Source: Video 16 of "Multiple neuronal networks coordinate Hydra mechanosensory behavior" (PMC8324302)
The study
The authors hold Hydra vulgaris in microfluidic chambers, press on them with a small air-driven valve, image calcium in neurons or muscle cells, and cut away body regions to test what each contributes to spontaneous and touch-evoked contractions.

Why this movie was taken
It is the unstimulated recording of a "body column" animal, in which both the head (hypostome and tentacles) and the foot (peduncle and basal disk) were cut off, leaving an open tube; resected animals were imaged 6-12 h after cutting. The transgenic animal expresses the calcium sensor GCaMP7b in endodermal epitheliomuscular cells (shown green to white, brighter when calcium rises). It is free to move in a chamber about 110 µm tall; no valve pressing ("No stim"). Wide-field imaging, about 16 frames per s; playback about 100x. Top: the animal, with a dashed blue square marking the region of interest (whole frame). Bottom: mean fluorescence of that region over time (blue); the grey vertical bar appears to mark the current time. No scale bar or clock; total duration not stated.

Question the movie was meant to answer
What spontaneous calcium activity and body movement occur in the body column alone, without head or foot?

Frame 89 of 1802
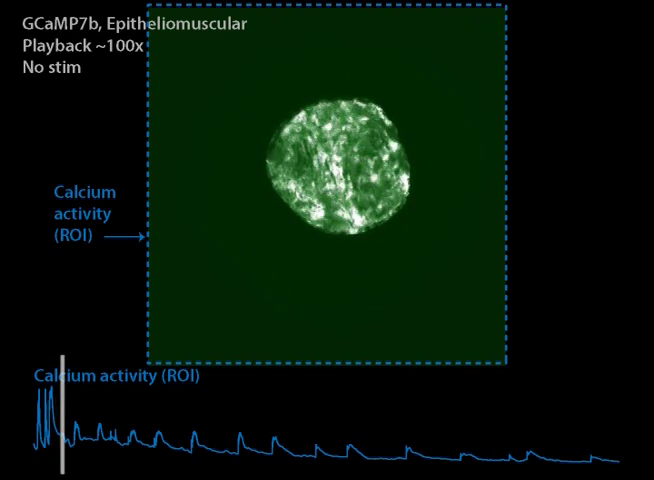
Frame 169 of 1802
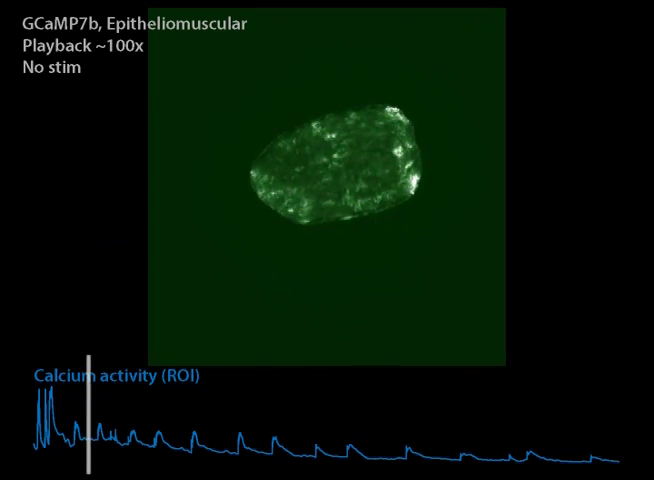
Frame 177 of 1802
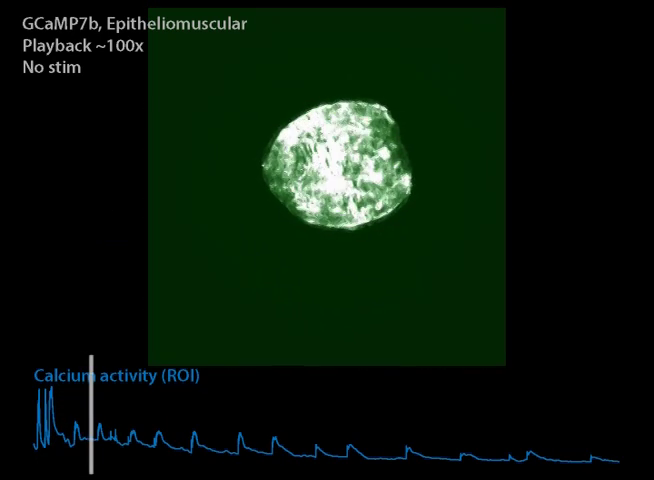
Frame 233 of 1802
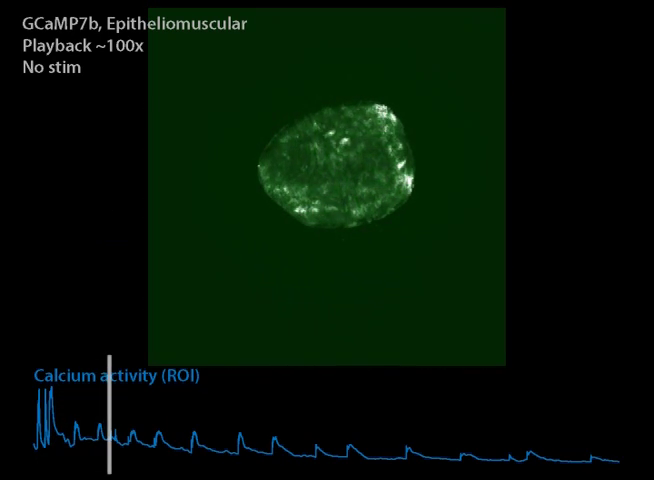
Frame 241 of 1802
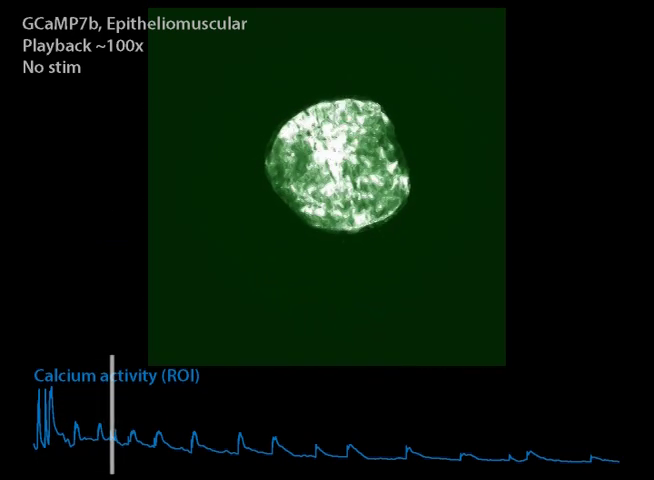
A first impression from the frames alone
Endodermal flash brightness falls steeply after the third contraction while shortening hardly falls. Seen: the flashes at 177 and 241-258 saturate much of the tissue, whereas those at 669, 1029 and 1543 are patchy and much dimmer. The notes nevertheless measure shortening of 18-24% for the first three contractions and 16-23% for the next three. Bleaching alone fits poorly, because the drop comes abruptly after event three and the same sensor later saturates at the corners. Inference: endodermal calcium and the force that shortens the tube may be separately regulated, with ectodermal drive preserved while endodermal recruitment wanes. A higher resting signal, bleaching, or longer trains compensating for weaker pulses could contribute.

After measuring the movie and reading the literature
Dimmer later Hydra muscle flashes, slower contractions
In one Hydra body tube without head or foot, the inner muscle layer flashed two to three times less brightly after its first three contractions, and although two later contractions shortened the tube almost as far, they did so more slowly, so the movie does not show calcium and contraction force coming apart.

Hydra's body wall has two muscle layers: outer fibres shorten the tube, inner ones run around it. The first reader saw inner-layer flashes fade after the third contraction while shortening seemed preserved, and proposed that the outer layer carries on while the inner one drops out.

What cannot be tested comes first. The movie has no outer-layer signal, no force measurement and no light control. It is one animal with nine contractions.

The fading is real. The body centre rises 137-149 units in the first three contractions, then 72 and 48, then 15-43. Clipping understates the early flashes, and the printed trace shows the same step, 50-58 px against 25 and 17.

Preserved shortening holds for two of six later contractions (20% and 15%, against 16-21% early); the other four manage 3-10%. For those two the extent per unit of calcium does double. But all six later contractions are slower than all three early ones, and those that reach a similar end length take 19-40 s rather than 8-13 s. Extent alone is therefore a poor guide to force. Over nine events speed follows calcium (r=0.92).

That link has limits. It weakens when event order is held fixed (0.67; ranks 0.46), the ratio of speed to calcium varies fourfold over all events, and the flash at frame 1257 is fairly bright with almost no shortening. In the one other movie where I could try it, video 14, it did not repeat (Spearman -0.30, p=0.06, 38 pulses, crude length measure). So I do not claim a rule, only that this movie does not show calcium and contraction coming apart.

The cause of the bright start is open. Bleaching predicts less than half of it. The cursor is wrong: the images cover about a fifth of the printed trace, which puts the bright flashes in roughly the first three minutes if the trace is 100 minutes long. The authors say blue light raises contractile activity for 2-5 minutes. Yet early flashes are not larger in the normal, footless or headless animals (ratios 1.0-1.2) and only partly so in the bisected one (1.9, against 3.6 here). Light may have started the bout, but that is not shown, and handling or wound stress would look the same.

The paper plots no flash size against shortening, including the supplement that shows body length. Independent evidence that the layers can act separately exists in intact animals, but this movie adds none. The result is ordinary, with a useful warning about the time axis of videos 16 and 14.

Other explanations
1. Ectodermal drive preserved while endodermal recruitment wanes (first reader). For: 2 of 6 later events shorten 15-20% at a third to a half of the calcium; shortening per trace unit doubles; video 14 shows no positive calcium-speed link; the flash at 1257 breaks the link. Against: speed is lower in 6 of 6 later events and extent in 4 of 6 is only 3-10%. Not excluded, since no ectodermal signal exists. About 12%.

2. Photobleaching alone. For: the paper blames it for falling amplitude in this line; amplitude after 7 min decays with tau about 88 min (two pulses of 8-10 px at 13-14 min and a 4 px one were left out of that fit). Against: it predicts about 23 px for the first three events, which reach 50-58, and bleaching cannot slow contraction. About 5% as sole cause; likely for the slow decline.

3. Saturation or display scaling. Against: clipping reduces the early flashes, so it hides the drop; the printed trace shows the same step. About 2% for the drop. Clipping does affect the speed-per-calcium ratios.

4. Fatigue or a slow change of state in the cut tissue (knobs brighten as flashes fade), lowering calcium and speed in parallel without one causing the other. For: event order accounts for part of the correlation. Against: the drop is abrupt. About 20%; overlaps with the wound or handling version of the best explanation.

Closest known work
Nearest: PMC8324302 (source, opened). Same recording; states light-raised activity for 2-5 min and bleaching of amplitude. Left as new: only the size of the drop against shortening extent and speed, in one animal, and the cursor error.

PMC7452734 (opened): osmolarity changes ectodermal but not endodermal muscle activity, with contraction following ectoderm. Same: the layers can be affected separately. Differs: intact mounted animals, activity rates, not flash size against shortening.

PMC8144215 (opened): body motor neurons fire before longitudinal contraction; stronger blue light triggers earlier firing near the neck. Differs: neurons, and that region is cut away here.

PMC12464818, PMC6918707: seen in search only, Hydra opsins; leads only.

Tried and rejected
Bleaching as sole cause: back-extrapolation falls short 2.2-2.5 fold. Saturation: cross-checked with the printed trace. Outline threshold: three values agree within about 1 point. Longer trains compensating: integrated calcium to 90% shortening is similar for events 1, 2, 4 (1003, 917, 907), 782 for event 5, so compensation by duration is possible there; event 9 (1234) shortens only 10%. Early surge as a general light response: not seen in 3 of 4 other animals. Calcium-speed link as a general rule: not repeated in video 14. Speed in videos 4, 10, 12 was not measured: if their images span 100 min, kept frames are about 13 s apart, too coarse. Single pulses cannot be resolved at every 4th frame. First trace alignments were contaminated by the printed label and redone.

